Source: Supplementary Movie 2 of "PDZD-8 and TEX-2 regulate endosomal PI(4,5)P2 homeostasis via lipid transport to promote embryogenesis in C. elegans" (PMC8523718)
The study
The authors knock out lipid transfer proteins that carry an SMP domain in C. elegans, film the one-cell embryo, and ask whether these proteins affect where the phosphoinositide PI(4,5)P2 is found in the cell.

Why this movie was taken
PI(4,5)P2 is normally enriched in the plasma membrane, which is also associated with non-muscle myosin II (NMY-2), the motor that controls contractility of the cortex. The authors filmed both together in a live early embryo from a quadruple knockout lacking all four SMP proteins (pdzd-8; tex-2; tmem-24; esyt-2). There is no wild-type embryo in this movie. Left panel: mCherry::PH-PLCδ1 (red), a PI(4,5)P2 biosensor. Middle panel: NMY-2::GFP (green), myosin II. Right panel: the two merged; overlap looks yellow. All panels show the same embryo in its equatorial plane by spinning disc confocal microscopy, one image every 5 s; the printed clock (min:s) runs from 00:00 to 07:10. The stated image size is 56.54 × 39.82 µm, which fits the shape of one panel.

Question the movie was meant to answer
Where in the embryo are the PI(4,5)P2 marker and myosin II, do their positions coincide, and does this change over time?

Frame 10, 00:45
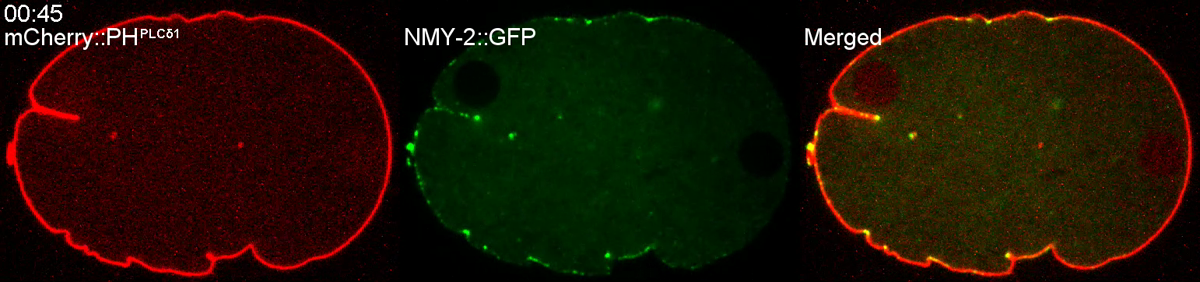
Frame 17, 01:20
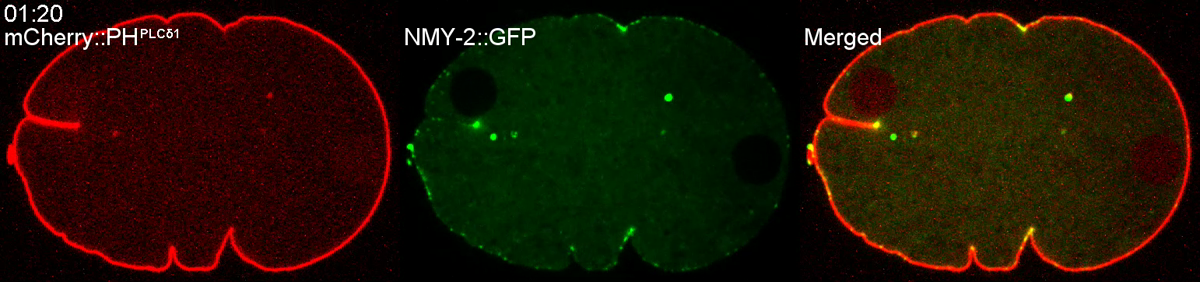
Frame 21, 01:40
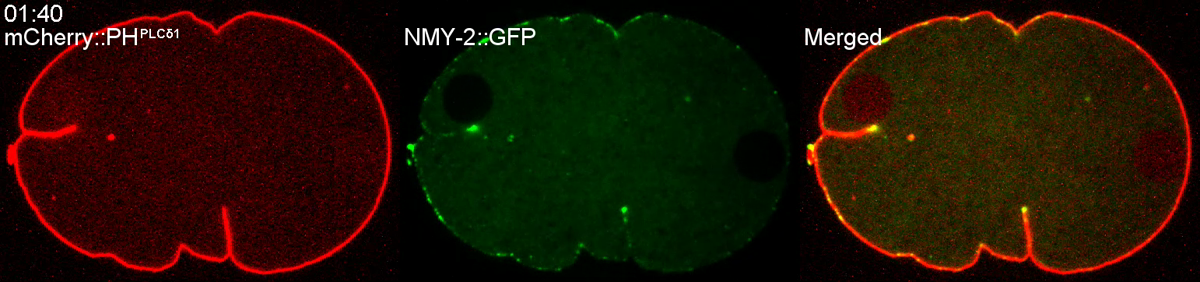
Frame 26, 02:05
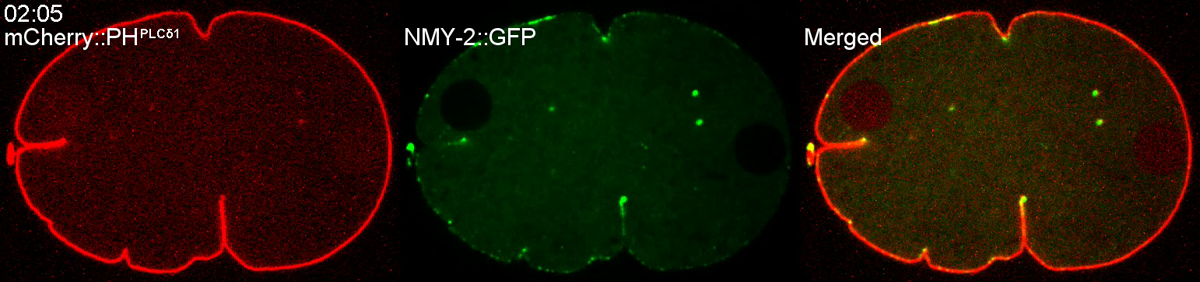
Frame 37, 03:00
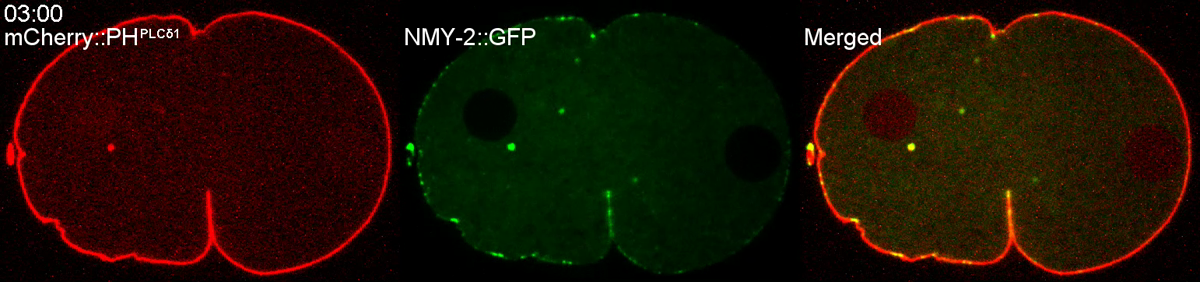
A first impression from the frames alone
One anterior body seems to brighten and dim repeatedly in PI(4,5)P2 marker, perhaps about every 25-35 s. Seen in sampled frames: PH signal at nearly the same site is clear at 00:20, 00:45, 01:10, 01:25-01:40, 02:00, 02:25-02:35, 03:00 and 03:25, and weak or absent at 00:35, 01:20, 01:50, 02:05, 03:15 and 03:40. The notes treat these as separate rebounds. Established: the zygote cortex has pulsed RHO-1/actomyosin contractions with periods of tens of seconds. Inference: PI(4,5)P2 on a vesicle may be made and destroyed in cycles, possibly driven by the same excitable network. Irregular sampling and bobbing through focus could imitate a rhythm, and identity across gaps is not certain.

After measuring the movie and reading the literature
Flickering vesicle shows no detectable rhythm
One small vesicle in a mutant worm embryo does brighten and dim in its lipid marker, but when every 5-second frame is measured no 25-35 s beat can be detected, and much of the flicker is what a body wobbling through a thin focal plane would give.

The claim needed three tests: a period at full frame rate, coupling to the cortex, and separation of lipid change from focus. The first found nothing but has limited power; the second was uninformative; the third cannot be done without z-stacks or a constitutive vesicle marker.

In embryos lacking all four SMP proteins, PI(4,5)P2 builds up on endosomes, which attract myosin II. One such body in the anterior cytoplasm was suggested to make and lose PI(4,5)P2 every 25-35 s. The body and its flicker are real; Fig. 2a of the paper appears to show it.

A rhythm was not detected. In 0 of 4 time windows does PH signal have excess power near 30 s (p=0.49-0.87), and its autocorrelation there is negative. Four of seven peak intervals do fall in the claimed range over the longest window, but a constant object jittering through focus gives a median interval of 25 s, so this is weak support. Body myosin in the first 105 s comes nearest to a period (p=0.065, uncorrected). A strong 30 s sine would be found in 85% of runs, weaker or off-30 s ones usually not. The sampled stills also hid a twofold alternation between successive frames.

Correlation with cortical myosin is not significant (p=0.58), yet the cortex trace itself did not show its known pulse, so no conclusion on coupling follows.

Much of the flicker is compatible with focus movement: both markers fall together repeatedly, in-plane steps are about 0.3 µm, and the model reproduces the variability and the PH/myosin correlation, under an assumed section thickness and colour offset. Two things it does not reproduce are the slow change in myosin-to-PH ratio and a myosin loss at 02:40 with PH almost unchanged. These suggest myosin exchange, already reported for large vesicles in the phosphatase-depleted strain. After total loss near 02:10 the returning body may be another one.

In Movie 1, 0 of 2 long-lived QKO bodies show the period (p=0.69, 0.89), with saturation limiting that control. The kinase PPK-1 is not seen on QKO puncta.

The zygote's 30 s cortical oscillation is established (PMC5354522). Searches returned no cycling endosomal PI(4,5)P2, but with no rhythm detected on this one body there is nothing to call new. The statement covers one body in one embryo, plus two bodies in a second.

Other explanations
1. Regular PI(4,5)P2 cycles of 25-35 s: about 5%. For: real up-down signal; 4 of 7 intervals in range over f1-44. Against: 0 of 4 windows show it, negative autocorrelation, 0 of 2 QKO bodies in Movie 1; PPK-1 kinase not seen on QKO puncta (Supplementary Fig. 2c), which argues against resynthesis in place but not by other kinases. Low power is why this is not lower.
2. Entrained by the cortical RHO-1/actomyosin pacemaker (about 30 s): about 2%. For: same nominal timescale; body NMY-2 f5-25 p=0.065. Against: no significant lag correlation (p=0.58, 0.31). That test is weak, since the cortex trace shows no 30 s pulse here.
3. Real but irregular loading and unloading of PI(4,5)P2: about 13%. For: PH-only swings; NMY seen before PH in f2-5. Against: focus plus colour offset predicts equal decoupling; Movie 1 bodies hold steady PH for long stretches (saturation caveat).
4. Different bodies passing one place, none changing: about 10% as main cause. For: loss at f27 and changed colour ratio; neighbour at f12-21. Against: position is continuous in f9-25 and f28-42.

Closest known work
PMC8523718 (opened, nearest): same body pictured, transient NMY-2 on PI(4,5)P2 vesicles; no full-rate PH trace of a punctum.
PMC5354522 (opened): about 30 s NMY-2/active RhoA oscillation in the C. elegans zygote cortex by autocorrelation; no vesicles or PI(4,5)P2; 12 of 25 control embryos were left out for lacking a detectable second peak.
PMC6679585 (opened): zygote PH-PLCδ1 'domains' are filopodia, so PH brightness can reflect geometry; not vesicles.
PMC4358339 (opened): OCRL loss and actin comets on vesicles; no rhythm.
PMC4359923, PMC5483015 (openings only): actomyosin coats on vesicles.
Left as new: nothing established; only an untested irregular PH/NMY-2 decoupling on 1 body.

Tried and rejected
Movie 1 body B: first track lost the object and gave false dips (CV 0.32); redone with a whole-window search (CV 0.16). First count of other PH spots was mostly noise peaks (100-150 per frame) and gave a false rho of 0.61; strict threshold 0.16. Spot width as a defocus gauge: uninformative. My earlier statement that a clean rhythm would have been seen was too strong and is narrowed by the power test; so is the cortex claim. Local null limits at f25, f37-41 are inflated by other bright structures; at f40 PH 42 is below its inflated limit of 59.

